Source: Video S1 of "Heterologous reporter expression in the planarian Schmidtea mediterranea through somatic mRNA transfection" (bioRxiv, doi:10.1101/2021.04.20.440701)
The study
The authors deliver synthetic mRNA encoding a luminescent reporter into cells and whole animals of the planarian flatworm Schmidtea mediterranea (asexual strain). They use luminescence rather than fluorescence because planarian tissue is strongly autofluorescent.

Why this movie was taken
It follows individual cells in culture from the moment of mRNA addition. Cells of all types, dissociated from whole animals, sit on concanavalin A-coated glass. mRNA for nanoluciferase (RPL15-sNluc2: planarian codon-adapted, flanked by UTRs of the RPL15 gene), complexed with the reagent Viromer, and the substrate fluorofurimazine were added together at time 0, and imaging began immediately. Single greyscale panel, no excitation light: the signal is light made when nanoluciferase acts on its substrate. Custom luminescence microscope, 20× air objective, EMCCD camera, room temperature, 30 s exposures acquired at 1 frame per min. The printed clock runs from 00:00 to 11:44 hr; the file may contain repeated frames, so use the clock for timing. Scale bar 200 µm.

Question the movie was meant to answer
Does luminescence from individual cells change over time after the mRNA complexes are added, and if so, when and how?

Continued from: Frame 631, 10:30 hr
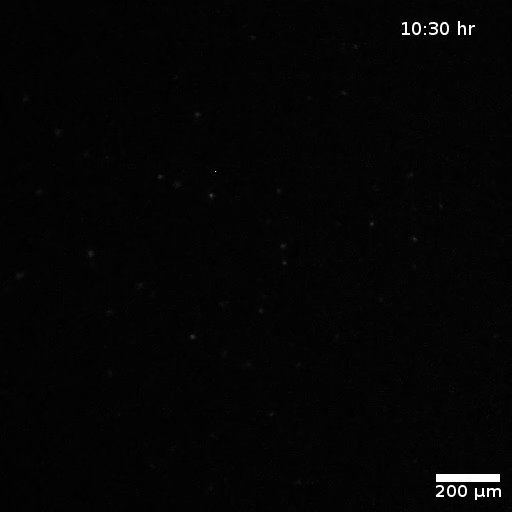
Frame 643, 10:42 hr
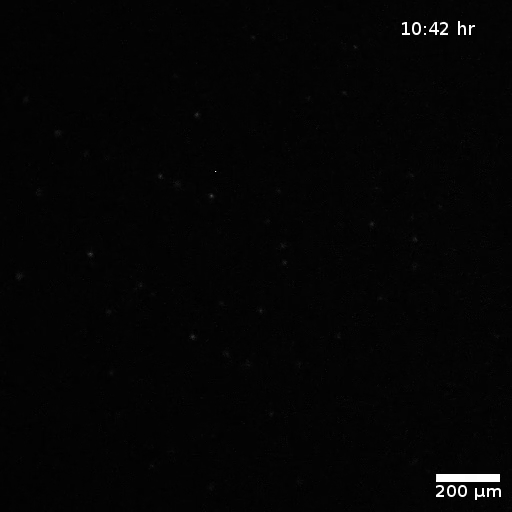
The planarian cells barely change over these 12 minutes. The same roughly 40 sources persist, so active nanoluciferase and usable substrate remain in cells that are close to the detection limit. A few, such as those toward the upper right, look slightly weaker, which fits continuing mRNA and enzyme turnover, falling substrate, or both. The change is close to frame-to-frame flicker, so a rate of loss cannot be read over so short a time.

No silent cell clearly begins translating, and no cell fails abruptly. No haze appears either. The earlier hazes lasted a few minutes and far outshone the cells at their centres, even dim ones, so rupture of an enzyme-rich cell is unlikely in this interval.

Two compact flashes near the centre right at 10:38 are gone by 10:40, too brief for synthesis and loss of enzyme, so they are probably detector events.

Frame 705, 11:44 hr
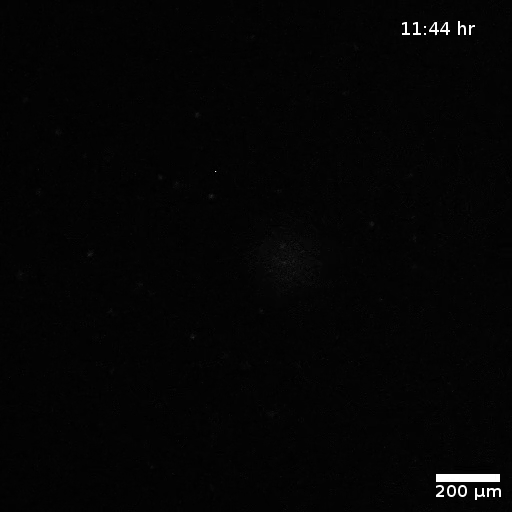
A brief cloud of released nanoluciferase appears in the medium almost twelve hours after mRNA addition. A haze roughly 300 µm across, absent at 11:42, surrounds the central pair at 11:44 and is most intense near its lower member. Both members remain as weak spots within it, so neither has simply emptied. Partial leakage from the lower cell or rupture of an unlit, enzyme-filled neighbour could each explain it; a glowing cell floating above focus would have to be brighter than any cell now lit.

Summed over its area, the haze holds tens of times the light either dim cell gave just before, as with the 07:50 and 09:36 hazes. Some nearly dark cells therefore probably keep much active enzyme and are short of substrate inside, so the fading is not only enzyme loss.

Elsewhere the cells keep dimming in place, losing about 40% of their light since 10:42, and no silent cell clearly switches on. The whole course so far is staggered onset over hours, then slow shared decline punctuated by abrupt single-cell losses and brief clouds of released enzyme.

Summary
Dissociated planarian cells take up Viromer-mRNA complexes, probably by endocytosis. Some mRNA must reach the cytosol, where ribosomes make nanoluciferase, which glows with fluorofurimazine. Light therefore follows active enzyme only while substrate is adequate. At 00:00 no cell is recognisably lit; the first rises within about 8 minutes. Detectable sources reach about 18 by 00:58, 30 by 01:20, 45 by 01:44 and roughly 100 by 03:48, while new onsets and individual losses overlap. Onsets are most frequent near 02:00 to 02:30 and become sparse after about 04:00, though modest ones continue until about 10:00. Some cells brighten within minutes, others climb slowly. Total displayed light peaks near 03:00 to 03:30 and falls from about 03:50, when loss overtakes gain. Decline then spreads to nearly all cells, probably through limiting substrate with mRNA and enzyme loss. Abrupt single-cell losses punctuate it. Diffuse hazes at 03:44, 05:30, 07:50, 08:12, 09:36 and 11:44, with a small halo at 08:02, suggest enzyme escaping into the medium. Faint sources persist as fading continues to 13:18.

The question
The movie answers clearly that luminescence of individual cells changes, and when. The dark field at 00:00 becomes scattered lit cells by 00:26, a much larger population by 02:04 and 04:26, a broadly dimmed one at 07:54 and a faint remnant at 11:44. Frames in between show separate onsets, brightening and losses. Display saturation makes bright cells seem to hold, but four single-cell traces in the companion Video S2 show no long plateau: each rises, peaks 20 to 70 minutes after onset, and halves about two hours later. Why light falls is answered only partly. Fading at similar rates in early and late starters, and hazes brighter than the cells at their centres, point to substrate shortage inside cells, but mRNA and enzyme were not measured. Focus and movement affect some cells. Without a view of unlit cells, neither the transfected fraction nor cell types can be known.

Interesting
1. Cells exposed together start hours apart, and late ones can rise steeply (03:04 to 03:12). Staggering is certain; its cause is only plausible. In another single-cell mRNA study, random uptake and endosomal escape reproduce the scatter in onset [PMC4169511]. The first cell, lit within 8 minutes, may instead have had a damaged membrane. Test: wash out complexes early, track labelled mRNA with an endosome-damage reporter, and compare electroporation.

2. Each large haze outshines the cell at its centre, from about eightfold at 03:44 to more than twentyfold at 09:36. Enzyme freed into the medium apparently finds substrate that it lacked inside, so dim cells may still be full of enzyme. Efflux is one possible reason, but fluorofurimazine was not exported by human ABCB1 or ABCG2 [PMC10659404]; consumption by the enzyme itself, or slow entry, may matter more. Confidence is moderate. Test: fresh substrate late on, and gentle permeabilisation of dim cells.

3. Enzyme escape takes several forms. The 03:44 and 05:30 cells lose most of their light, as in lysis; the 07:50 and 09:36 cells stay lit and even brighten, suggesting a partial leak or an unlit neighbour bursting; the lower-left cell vanishes by 08:04 but a large haze appears there only at 08:12. Others, such as the cell lost between 09:22 and 09:24, go without haze and may have detached. Test: a membrane-impermeant dye with brightfield, tracking membranes and focus continuously.

